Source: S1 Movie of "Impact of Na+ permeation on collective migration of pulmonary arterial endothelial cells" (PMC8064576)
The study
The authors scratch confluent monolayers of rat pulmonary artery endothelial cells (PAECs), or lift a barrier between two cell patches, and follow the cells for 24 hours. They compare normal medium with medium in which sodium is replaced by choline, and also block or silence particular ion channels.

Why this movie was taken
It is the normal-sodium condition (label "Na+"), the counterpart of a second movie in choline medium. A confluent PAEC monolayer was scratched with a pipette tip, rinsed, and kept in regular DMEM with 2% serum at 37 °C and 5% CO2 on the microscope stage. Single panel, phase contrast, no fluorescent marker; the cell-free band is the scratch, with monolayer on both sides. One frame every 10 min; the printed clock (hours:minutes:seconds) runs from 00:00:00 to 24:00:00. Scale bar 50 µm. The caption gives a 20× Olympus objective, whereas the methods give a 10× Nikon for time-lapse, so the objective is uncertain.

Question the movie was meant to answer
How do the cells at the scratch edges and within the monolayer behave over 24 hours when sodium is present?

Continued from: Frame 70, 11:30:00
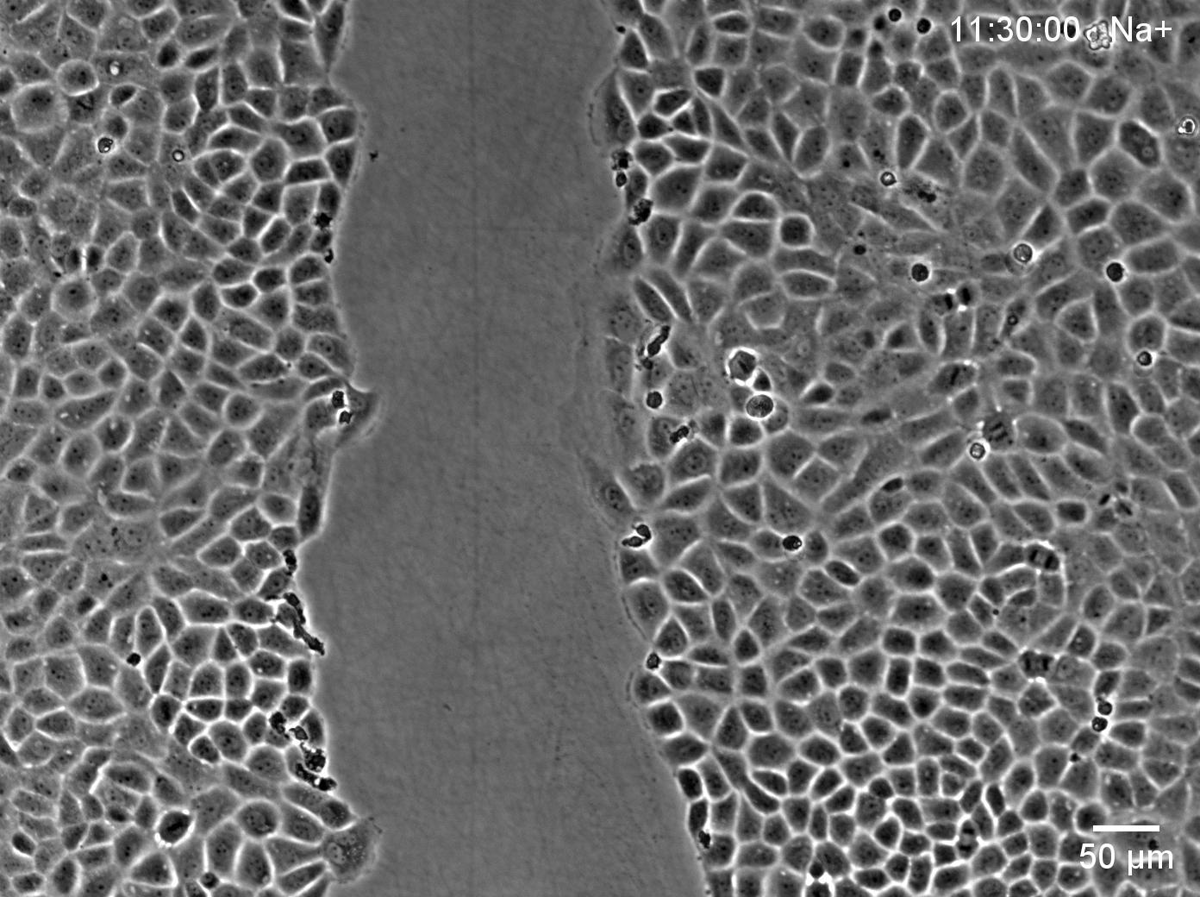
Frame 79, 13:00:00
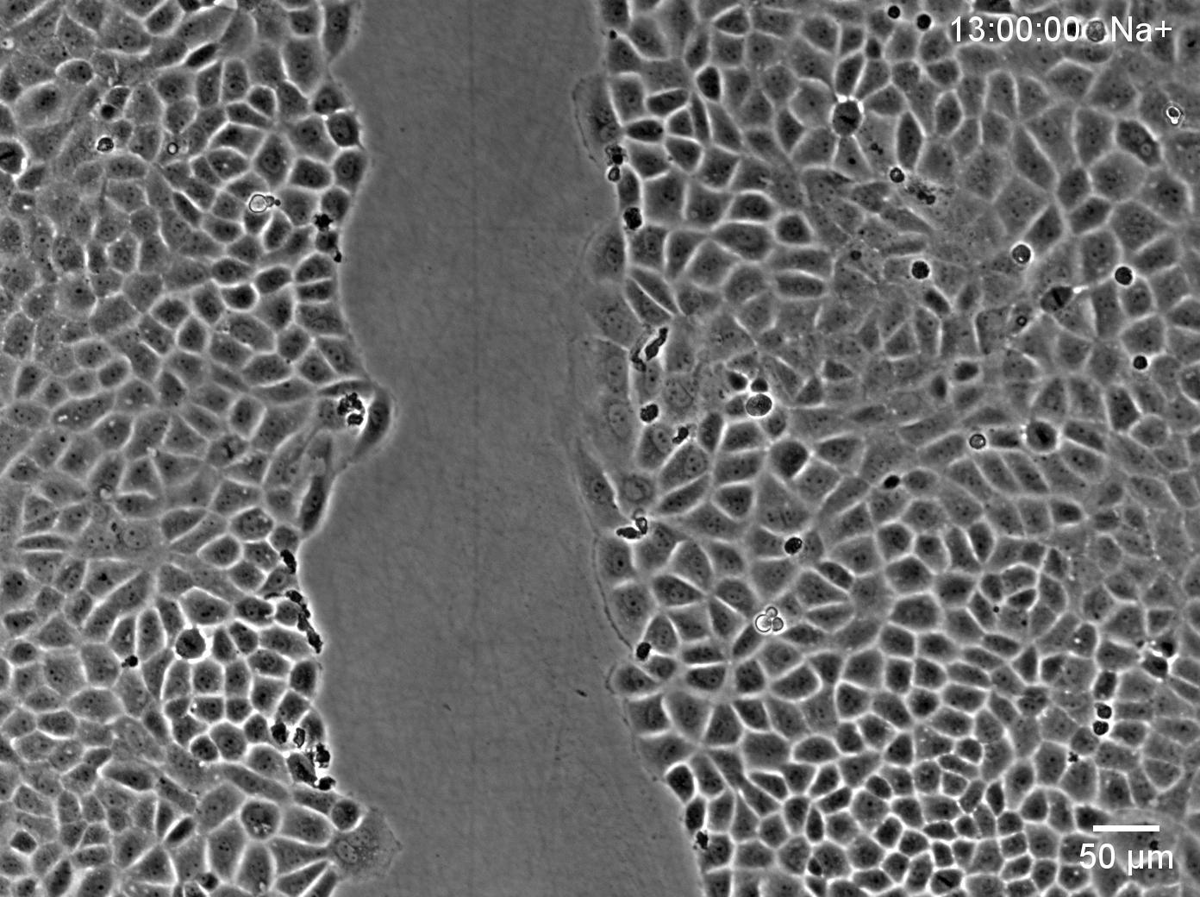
Protrusion is spreading along the wound, and cell bodies are catching up where lamellae already exist. On the damaged-strip side, the upper edge cell advances about 15 µm with its nucleus following, and a continuous thin rim now crosses the upper compact margin, where cells gain up to about 15 µm. High packing therefore delays movement but does not prevent it, though the lowest cells remain nearly still. Opposite, the pointed lamella is now filled by a dense, spindle-shaped cell body about 10 µm farther on, probably drawn forward by actomyosin against new adhesions; the debris-lined edge below stays put. Deep cells show no common drift.

Several earlier mitoses finish and new rounded cells appear. The ambiguous bright-rimmed cell was probably mitotic: it becomes two rounded bodies by 12:00, with small, dark cells there afterward.

Two new blebbing clusters, seen at 12:20 and 12:30, turn phase-bright within about 10 minutes, faster than earlier examples. Three older spheres turn dull, yet no lasting holes open.

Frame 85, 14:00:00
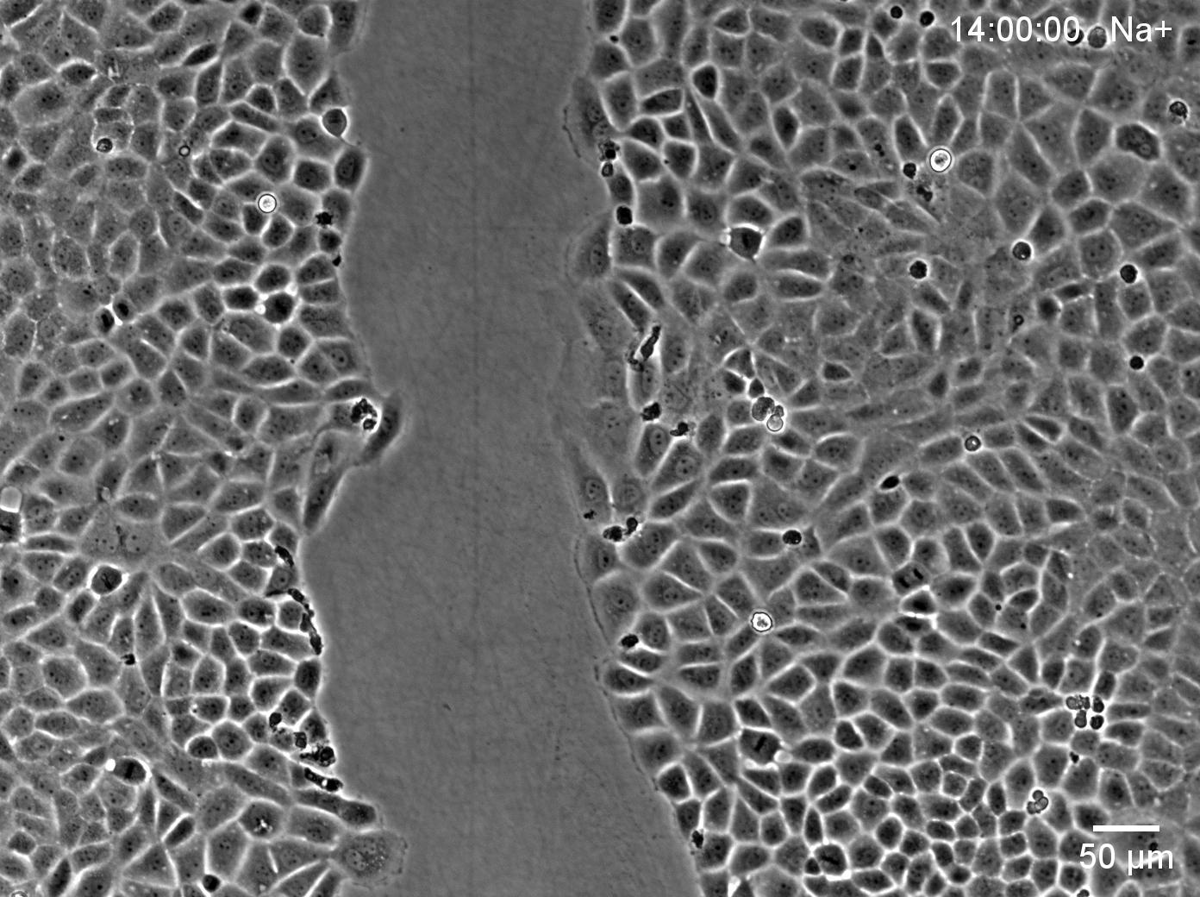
The damaged-strip side is now advancing along most of its length. Upper edge cells gain about 10 µm with their nuclei following, and the upper compact margin gains about 10 µm behind its thin rim, carrying debris along. Protrusion and body retraction are probably becoming better coupled there. Opposite, the spindle-shaped cell creeps about 5-8 µm and the lowest broad edge cell about 10 µm, while the debris-lined stretch between them stalls. Deep cells still show no common drift.

One division is traceable: a cell behind the leading stretch carries a metaphase plate from 13:10 to 13:30, separates its chromatin by 13:40 and has daughters by 13:50. Another, deeper in the sheet, reaches anaphase at 14:00.

Deaths continue. A cell deep in the sheet blebs at 13:20 and its lobes become one phase-bright sphere by 14:00; two older lobed bodies also round up. That suggests blebs merge or are resorbed as the dying body swells, before its membrane ruptures. New blebbed clusters appear in the compact region, again without lasting holes.

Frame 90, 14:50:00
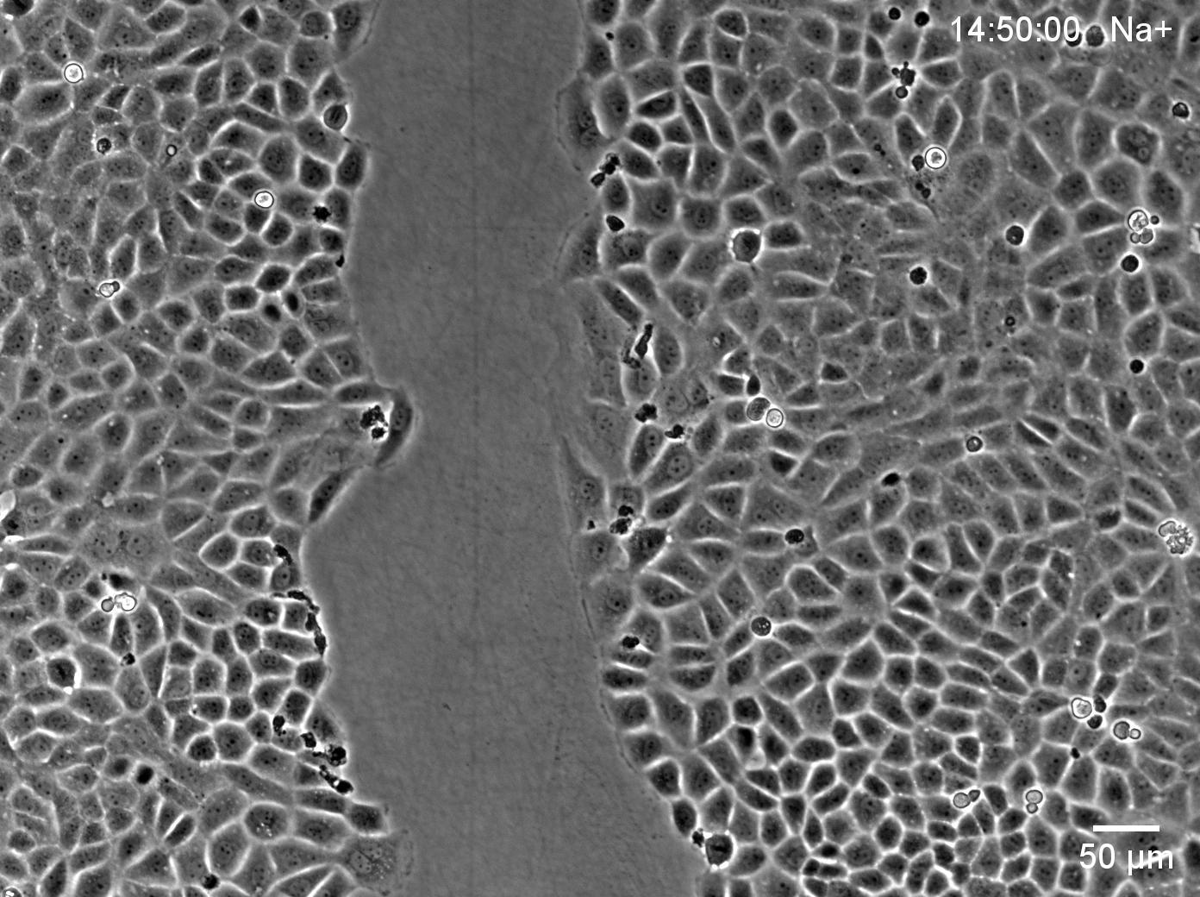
The front is still advancing patchily, with cells now pulling along stretches that had stalled. The spindle-shaped cell gains about 10 µm and its adjoining debris moves with it, while debris clusters on the lower part of the stalled margin also shift gapward by roughly 10 µm. This suggests the remnants are cargo on or between living cells more than fixed anchors; the upper part of that stretch stays nearly still. Opposite, upper edge cells gain about 5-10 µm and the compact margin about 5 µm. Deep cells show no common drift.

Division proceeds on both sides: the deep anaphase cell has separated by 14:10 and its daughters re-spread, and a metaphase cell in the compact region divides around 14:30.

Deaths cluster in this interval. One deep cell fragments into dark blebs at 14:30 and is phase-bright by 14:50; another cluster merges into fewer lobes. Behind the debris-lined edge, a rounded cell apparently blebs by 14:20, so rounding need not end in division. An older sphere dulls by 14:20, probably from membrane rupture, yet the sheet remains closed.

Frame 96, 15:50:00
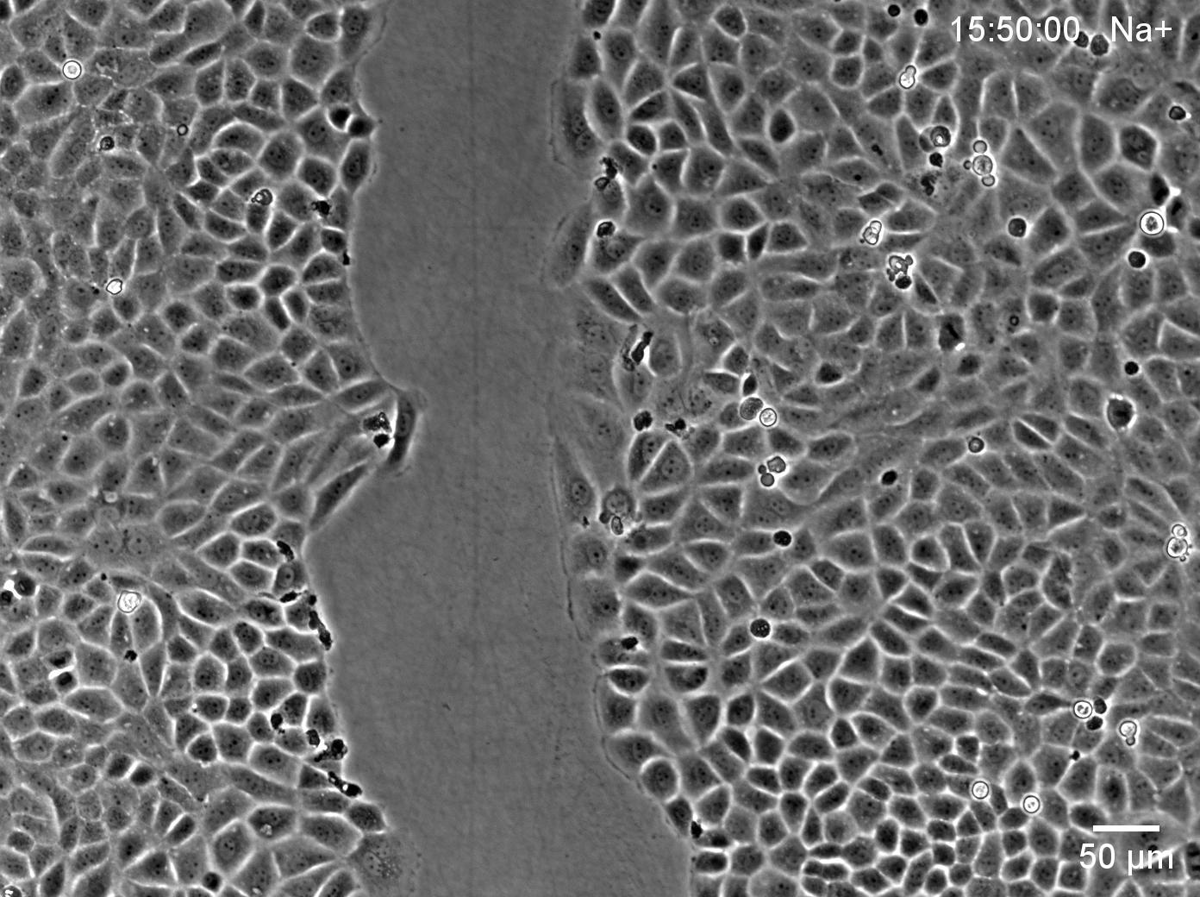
The two sheets are closing at about 13 µm per hour, roughly three times the 05:20-08:30 pace, and the lowest compact cells, nearly static until now, join in, shifting about 5-10 µm as a thin rim extends beside them. Upper edge cells on that side push lamellae about 10 µm farther. Opposite, the uppermost cells gain about 10 µm and the spindle-shaped cell about 5 µm, but most debris-lined neighbours barely move. The movement reaches several rows back and fades with distance: since wounding, cells about 40 µm behind the damaged-strip margin have moved some 37 µm gapward, those at 85 µm about 18 µm and at 130 µm about 10 µm, with almost none beyond 180 µm. Pull passed through junctions would give such a gradient, though followers crawling into freed space could too.

Migration does not exclude division: a rounded cell at the opposite upper margin gives two small, dark daughters that stay in the edge row. Behind the damaged-strip margin, a rounded cell splits by 15:10 and its daughters re-spread, while a deeper cell still holds a metaphase plate.

Deaths cluster deep in that sheet. One cell blebs by 15:10, two near neighbours by 15:30 and another, closer to the wound, by 15:40; most lobes become phase-bright within 10-20 minutes. This could reflect a shared local stress or signals from dying neighbours, and no lasting hole opens.

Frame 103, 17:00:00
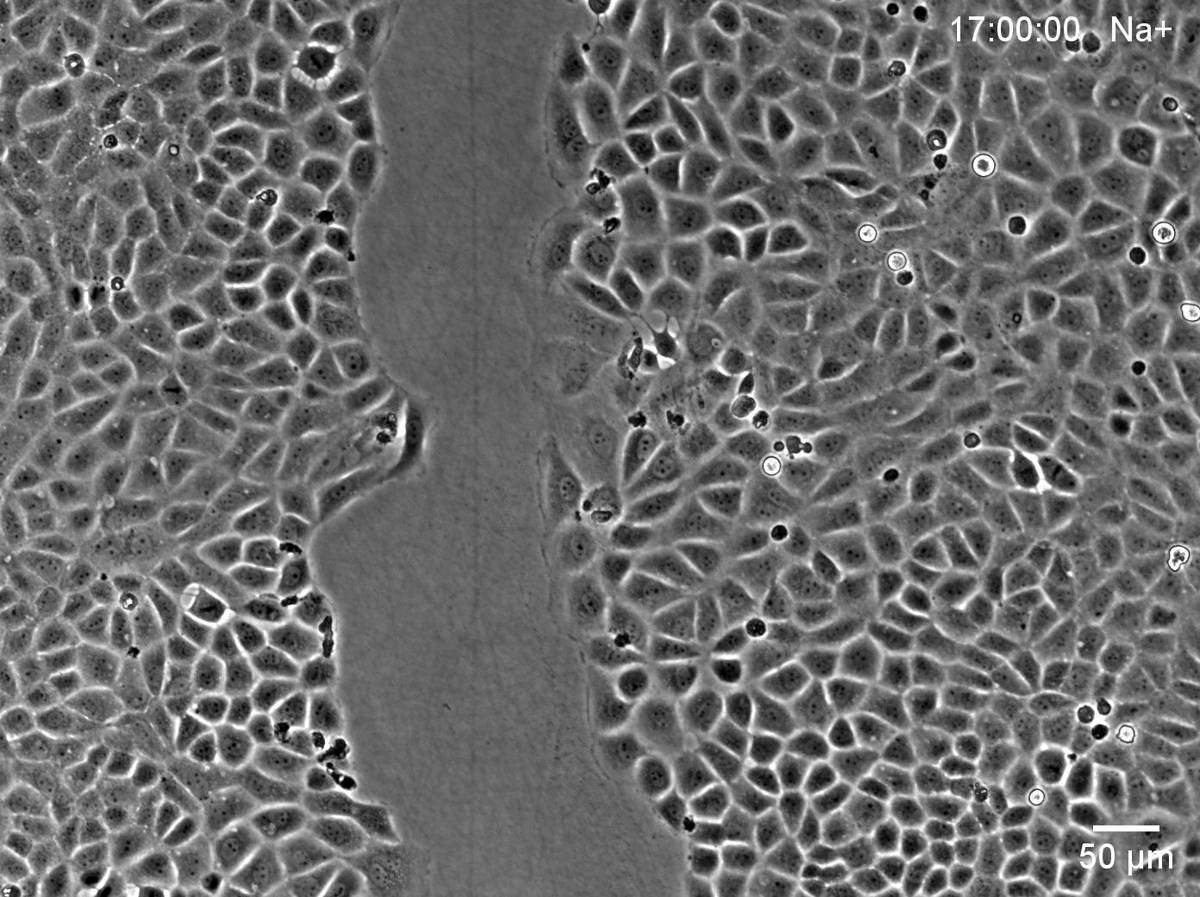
Both sheets keep closing at about 15 µm per hour, near the fastest pace so far, by coupled protrusion and body movement. On the damaged-strip side, edge nuclei move about 5-10 µm gapward behind thin lamellae, while the lowest compact cells gain less. Opposite, the uppermost cells and spindle-shaped cell gain about 10 µm, and the lowest broad edge cells slightly more. Deep cells show no common drift.

Some local cell contacts now loosen. Between 16:20 and 16:40, a small group deep in the damaged-strip sheet darkens and bright wedges appear at its borders; they are larger by 17:00. Another wedge opens behind the opposite margin, while a cell near the remnants shrinks, keeping thin strands. Cells rounding up for mitosis would darken, thicken and pull back from neighbours in this way, and earlier dividing cells here wore similar bright borders; tension in the sheet or early death could look the same, and no chromatin plate is clear yet.

Two deep cells divide at about 16:10 and 16:20 and their daughters re-spread, while a dark pair appears in the opposite sheet by 16:50. Several lobed dying bodies merge into single spheres, while older spheres dull and fresh dark blebs appear at 16:50.

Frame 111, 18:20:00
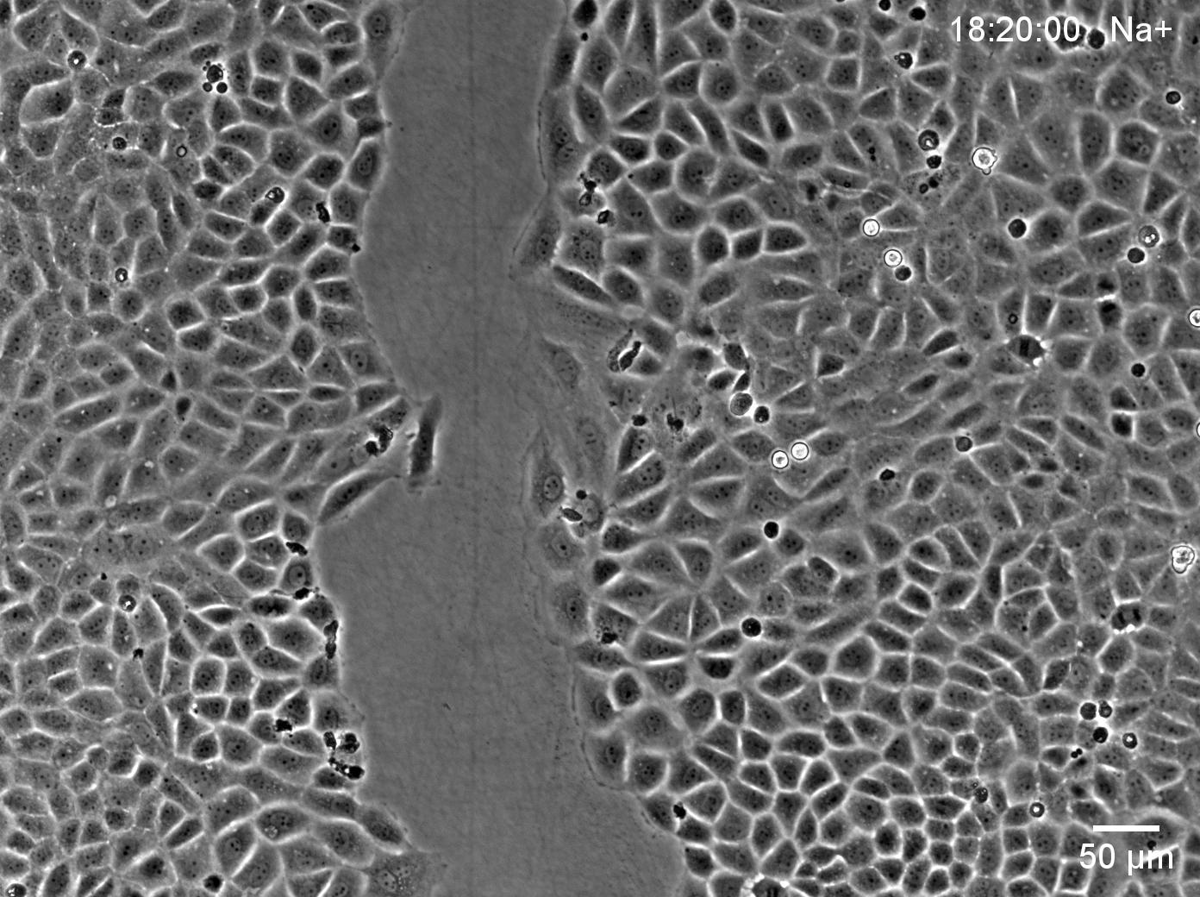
The edges keep closing, and the spindle-shaped cell now seems to pull partly free of the cells behind it, advancing about 5-10 µm while its contact with them thins. Its traction is probably outpacing its junctions, though a thin lamella could still link them. Opposite, an upper edge cell spreads a pointed lamella roughly 20 µm, and cells beside the damaged strip and along the compact margin gain about 10 µm. The lowest broad edge cells also advance about 10 µm, while debris-lined neighbours lag.

The darkened group deep in the damaged-strip sheet turns out to be mitotic: its cells are rounded with dark chromatin bars at 17:40, the bars have probably separated by 17:50, and the bright wedges close as the cells re-spread by 18:20. The loosening there was therefore rounding of dividing cells, and the sheet knits up afterward. Near the remnants, the shrunken cell re-spreads by about 17:30 as a neighbour contracts, holding thin strands and a dark bar, so retraction fibres around a mitotic cell are likely there too. Two more deep cells hold plates at 17:40-17:50.

One blebbed body becomes a phase-bright sphere by 17:50, and three older spheres dull, consistent with membrane rupture.

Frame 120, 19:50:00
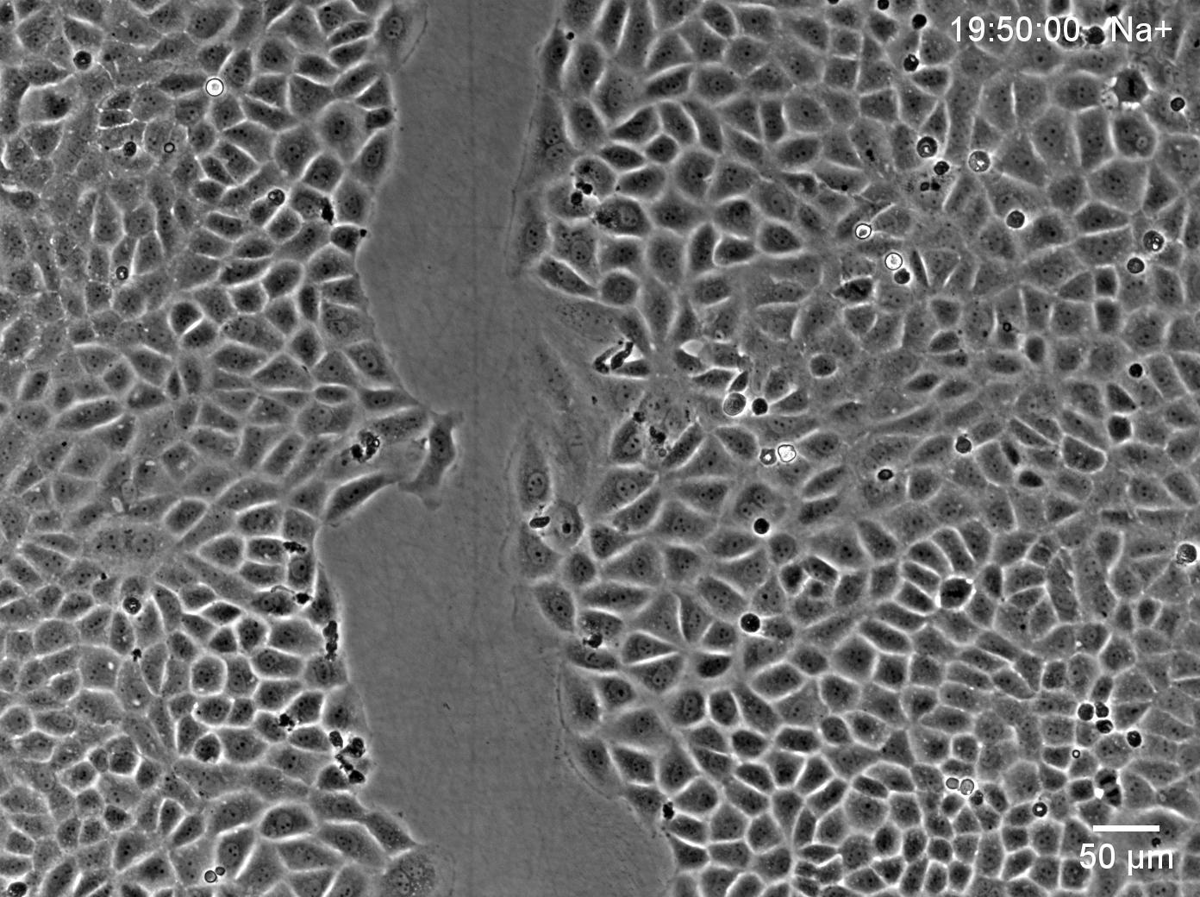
The two sheets are now close to meeting at their leading points. The spindle-shaped cell advances about 10 µm and broadens, and a thin lamella faces it from the opposite side, narrowing that part of the gap from roughly 60 to 40 µm. The thinning contact noted earlier has not broken: a thin arc still joins this cell to those behind, so its junctions have probably held or been rebuilt under tension. On the damaged-strip side, the upper pointed lamella barely extends while its cell body catches up. Compact-margin cells gain about 10 µm, but the opposite debris-lined stretch still lags. Cells up to about 130 µm behind the faster margin creep gapward by 3-8 µm; deeper ones show no common drift.

A deep cell divides around 18:40-18:50, leaving small, dark cells. A second stays rounded with a plate until about 19:10 and by 19:20 has left two compact, dark bodies, which have not re-spread by 19:50, unlike most daughters here. Beside the damaged strip, a flat edge cell rounds up by 19:50, possibly for mitosis, as its debris moves about 20 µm gapward.

In the compact region, a cell blebs at 19:20 and leaves two phase-bright spheres by 19:50. An older sphere collapses into a grainy remnant by 19:20.

